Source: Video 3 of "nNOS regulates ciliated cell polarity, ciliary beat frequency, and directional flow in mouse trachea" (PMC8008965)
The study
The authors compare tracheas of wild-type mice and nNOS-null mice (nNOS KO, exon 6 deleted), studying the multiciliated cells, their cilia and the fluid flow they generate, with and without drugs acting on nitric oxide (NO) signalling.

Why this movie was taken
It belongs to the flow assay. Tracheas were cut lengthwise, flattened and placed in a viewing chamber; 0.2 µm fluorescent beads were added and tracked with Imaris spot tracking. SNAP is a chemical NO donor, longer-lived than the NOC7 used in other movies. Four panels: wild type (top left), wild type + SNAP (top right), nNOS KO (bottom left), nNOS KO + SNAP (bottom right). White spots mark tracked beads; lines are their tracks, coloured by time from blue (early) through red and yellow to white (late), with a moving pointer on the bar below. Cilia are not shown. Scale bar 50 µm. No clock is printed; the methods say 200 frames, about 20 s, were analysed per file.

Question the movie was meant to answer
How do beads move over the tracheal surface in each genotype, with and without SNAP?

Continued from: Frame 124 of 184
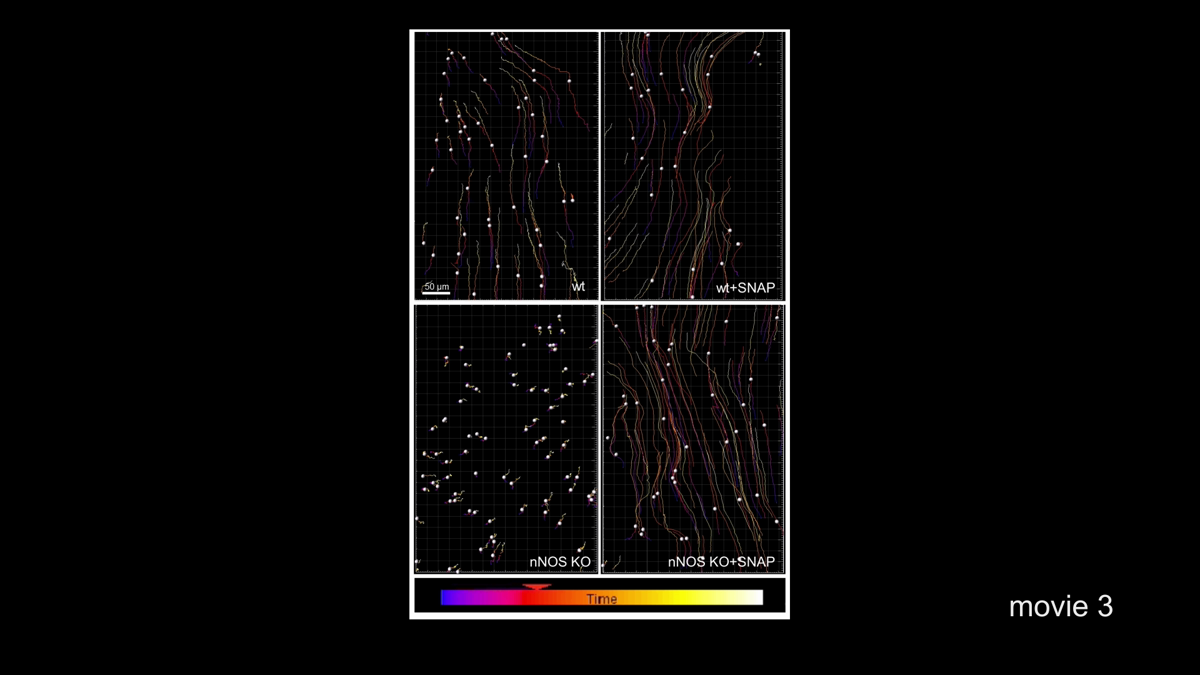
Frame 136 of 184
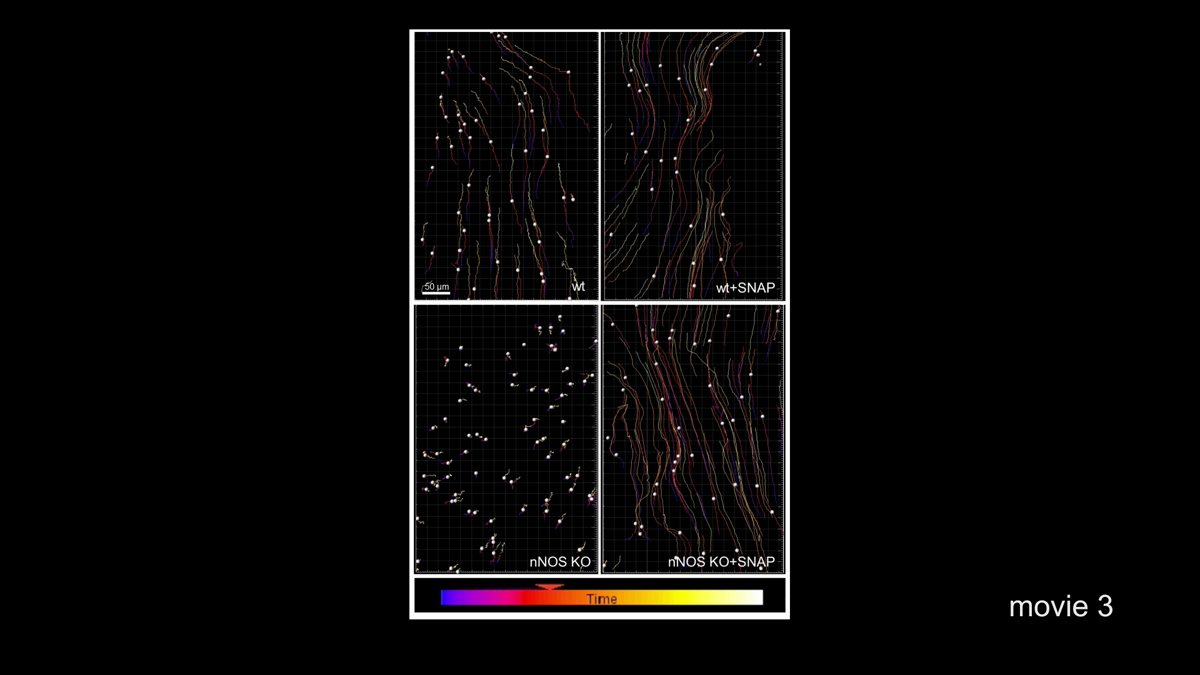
The multiciliated cells keep pumping at much the same rate for another 4% of the bar (about 0.8 s). Most wild-type beads advance about 3-10 µm and SNAP-treated wild-type beads about 7-22 µm. Beads in SNAP-treated null tissue typically move 17 µm, the fastest 35-45 µm, so transport there still outpaces wild type. Untreated null beads again shift only about 1-3 µm.

Several beads appear mid-field in both SNAP-treated tissues, presumably by drifting into focus. One beside the fast central stream of the rescued null tissue heads the same way but covers only about 13 µm in roughly 0.5 s, slower than its neighbour. This fits beads at different heights sharing one current.

On the slow flank, what appears to be one bead surges, then slows abruptly, moving about 50 µm in all. Such slowing recurs there, so a zone of weaker pumping remains possible alongside sticking or changing height; the beads cannot decide between them.

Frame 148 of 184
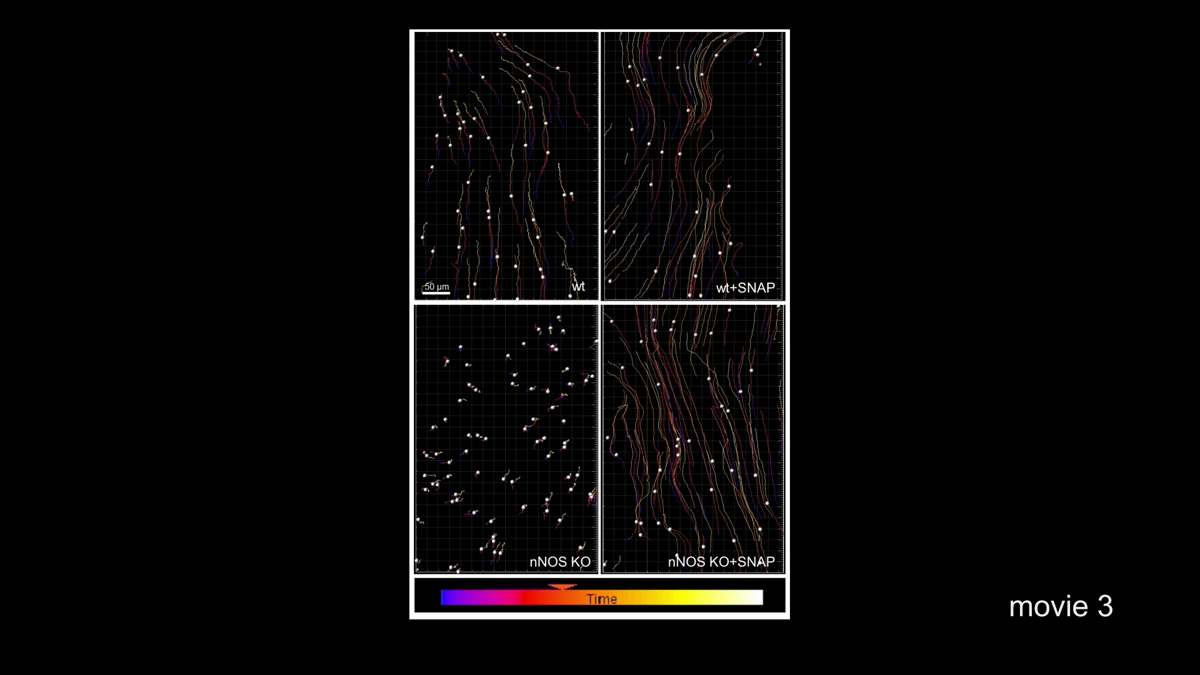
The multiciliated cells keep pumping for another 4% of the bar (about 0.8 s), with no sign of slowing. Most wild-type beads advance about 2-9 µm, with one near 20 µm. Most SNAP-treated wild-type beads move about 7-28 µm, and beads in SNAP-treated null tissue about 5-29 µm, typically 17 µm.

In SNAP-treated wild-type tissue, one bead surges and then decelerates, covering roughly 50 µm. In the rescued null tissue, of two close neighbours on similar paths, one speeds up to cover about 26 µm while the other creeps about 6 µm. Such contrasts probably reflect beads changing height in the current or touching the surface. Because surge-and-slow motion also occurs over wild-type cells given SNAP, it is weak evidence for a poorly pumping zone in the rescued tissue.

Untreated null beads again shift about 1-4 µm. Many now lie partway along tracks leaning the same way. Random steps tend to cancel while drift adds up, so a weak flow is likely, whether ciliary or chamber-driven.

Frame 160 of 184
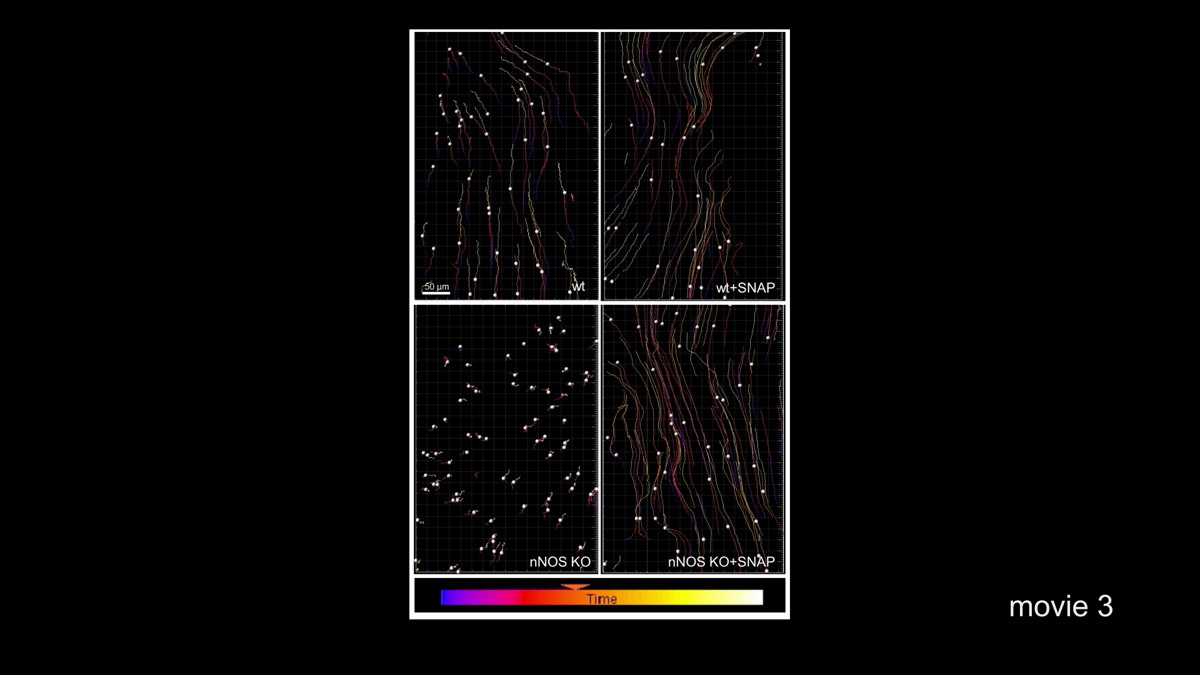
The multiciliated cells sustain the same flow for another 4% of the bar (about 0.8 s). SNAP has a half-life of 4-5 h without cells, and probably under 30 min in a dense cell suspension (PMC2362242), so stimulation should hardly fade across the roughly 8 s elapsed so far. Most wild-type beads advance about 3-11 µm, with two near 20 µm. Most SNAP-treated wild-type beads move about 5-18 µm, and beads in SNAP-treated null tissue typically 16 µm, the fastest tenth above 33 µm.

In the rescued null tissue, four neighbouring beads in the central stream travel roughly 34-43 µm the same way, a long shared displacement that marks directed flow fed by many cilia. Nearby, one bead moves about 30 µm while another, slightly upstream, creeps only about 5 µm, again suggesting differences in height or surface contact.

Untreated null beads still shift only about 1-3 µm. One disappears from its short track, probably by leaving focus, since no current strong enough to carry it away is visible.

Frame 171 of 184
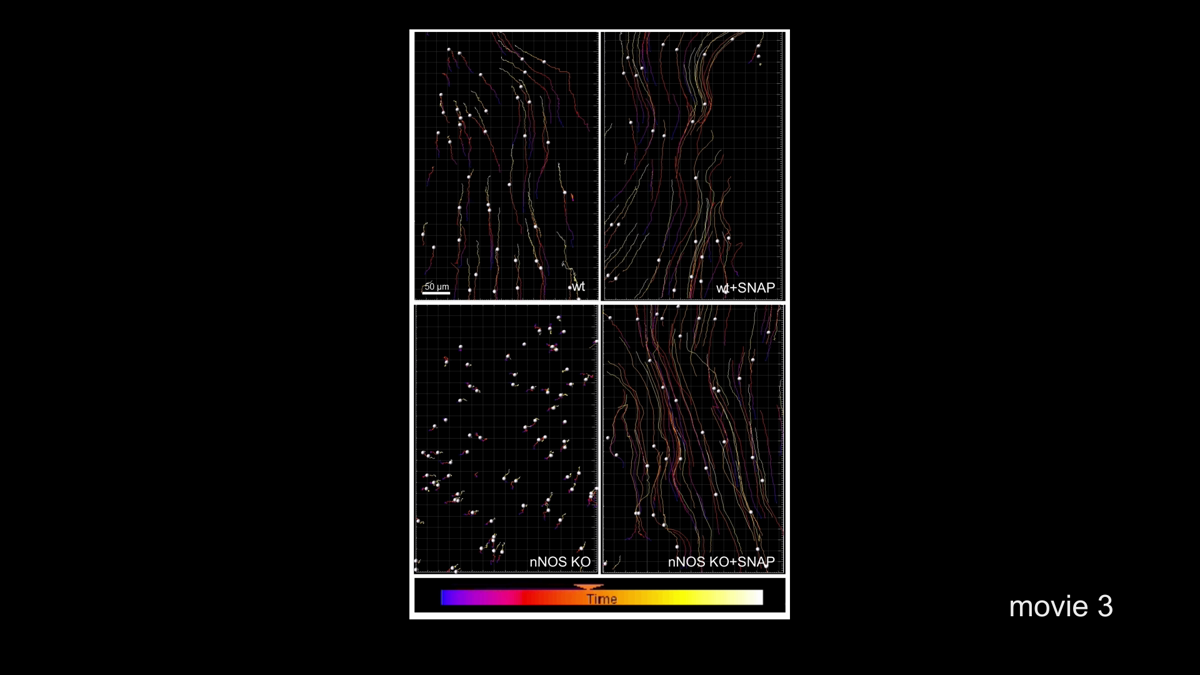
The multiciliated cells sustain directional pumping for another 4% of the bar (about 0.9 s), about 9 s in. Most wild-type beads advance about 2-8 µm and most SNAP-treated wild-type beads about 6-27 µm, with one near 45 µm. Beads in SNAP-treated null tissue typically move about 15 µm, most of them 4-28 µm. Untreated null beads again shift only about 1-3 µm.

In the rescued null tissue, only two of the four grouped central beads remain, having moved about 40-50 µm. The other two tracks end mid-stream, probably as those beads leave focus or the tracker loses them at this speed, so track length can understate transport where flow is fastest. Diffusion would move such beads only a few micrometres in this time, so their displacement reports current. Farther from the slow flank, one bead surges and then slows, covering about 60 µm, so this behaviour is not confined to the flank.

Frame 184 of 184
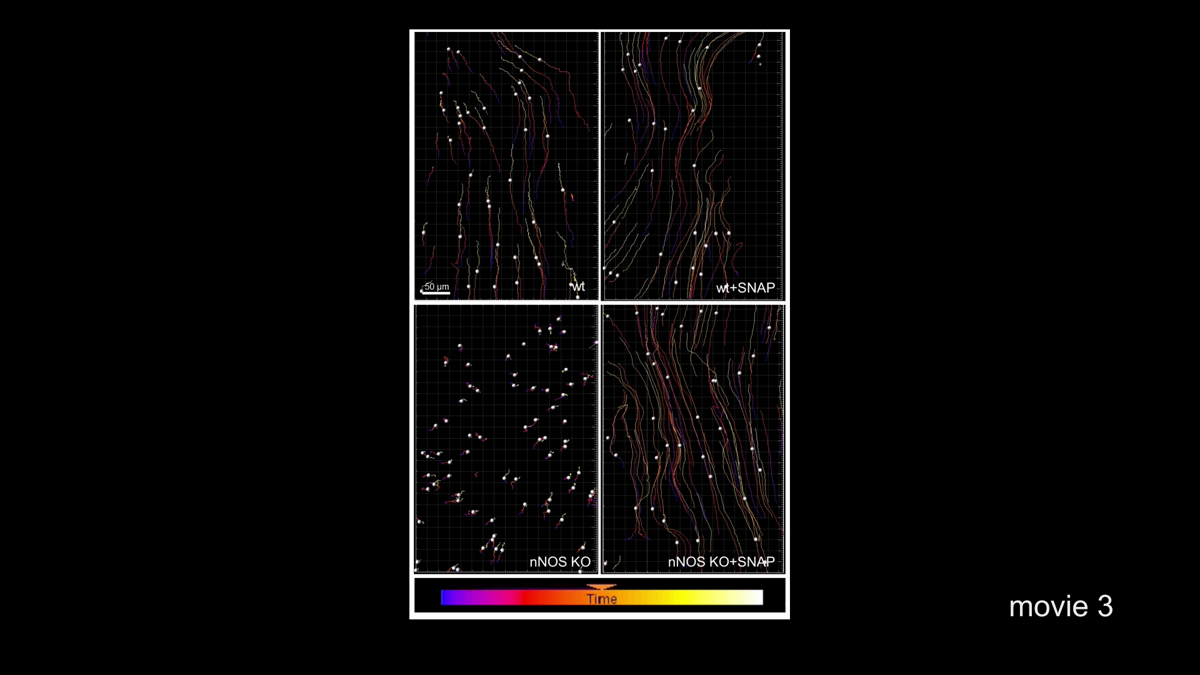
The multiciliated cells keep pumping unchanged for a final 4% of the bar (about 0.8 s). Most wild-type beads advance about 3-9 µm, SNAP-treated wild-type beads about 5-20 µm, and beads in SNAP-treated null tissue about 5-33 µm. Untreated null beads still shift only about 1-3 µm.

In SNAP-treated null tissue, two central neighbours travel about 45 µm side by side. Beside them a slow bead speeds up abruptly, covering about 50 µm in all, as expected if it rises into faster flow or comes free of the surface.

The clip ends with the pointer halfway, about 10 s in, so the later halves of the tracks are drawn but never played. Overall, nNOS-null epithelium moves fluid poorly, while null tissue given NO moves it at least as fast as wild type. Enough of its cilia are therefore probably present and aligned to pump, with NO likely raising beat frequency. Beads alone cannot confirm that, nor exclude a general stimulation by SNAP or some misaligned cells.

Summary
Multiciliated cells drive fluid along the tracheal surface when their many cilia beat fast enough in a shared direction. In other airway work, NO raises beat frequency through guanylyl cyclase and protein kinase G (PMC8538228); here the beads report only the resulting flow. The opening is a held view, and motion is first seen in frame 34. By frame 63 (about 2 s, if the bar spans 20 s), wild-type and both SNAP-treated tissues carry beads along long, aligned paths, and they continue steadily through frames 100 (about 4 s) and 148 (about 7.5 s). The clip ends at about 10 s.

In each 0.8-0.9 s interval, most wild-type beads move about 3-11 µm (median 6), SNAP-treated wild-type beads about 5-22 µm (median 12), and SNAP-treated null beads about 3-30 µm (median 14). Untreated null beads move about 1-3 µm, no more than free diffusion allows, yet as a group they drift steadily at nearly 1 µm/s. All the pumping tissues mix fast and slow beads, probably because of bead height, surface contact or local ciliary differences.

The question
Wild-type trachea carries beads directionally, while nNOS-null trachea barely moves them. With SNAP, wild-type flow is about twice as fast and null tissue gives long streams more than twice as fast as untreated wild type. The movie answers this descriptive question clearly: frame 1 shows all the tracks, and frames 63, 100, 148 and 184 show the beads travelling along them.

It answers only partly why. One field per condition gives no replication, tissue is not filmed before and after SNAP, and cilia are not visible. The companion movie 2 helps: what appears to be one null field, filmed with and without another donor (NOC7), carries beads roughly 2 µm without it and 10 µm with it in about 0.8 s, and its title reports faster beating. Rescue fits lost NO slowing cilia that are present and mostly aligned, but SNAP might stimulate beating generally and mask another defect. Titles of companion movies 6 and 7 mention null cells with uncoordinated beating, which a cGMP analogue does not reorient.

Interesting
1. SNAP-treated null tissue outpaces untreated wild type but is only slightly faster than SNAP-treated wild type. Normal NO may therefore leave pumping capacity unused in both genotypes; there is little sign that null cells respond more strongly in final speed. Untreated wild-type beads here move at only about 7 µm/s, against about 39 µm/s for particles over mouse trachea in other work (PMC2654158), though methods differ. Confidence is low to moderate. Test with SNAP dose curves across several mice, measuring beat frequency and flow together, with spent SNAP as control.

2. Null beads drift together, about two fifths of them by more than 10 µm between frames 63 and 184. The drift differs across the field: about 3 µm, mostly sideways, at one end and about 11 µm, obliquely, at the other. A rigid shift or uniform chamber flow would move all beads alike, so weak local ciliary flow or a slow swirl fits better. Drift is clear, its cause unknown, and tissue orientation is not stated. Test by stopping the cilia, rotating the tissue and mapping basal-foot direction.

3. Two beads on the slow flank of rescued tissue move only about 1 µm or less from frame 63 to 184 (about 8 s), far less than free diffusion usually allows. They are probably stuck to cells or mucus, which would make them poor evidence of weak pumping there. Confidence is moderate. Test with non-adhesive beads, gentle washing and simultaneous imaging of cilia and bead height.

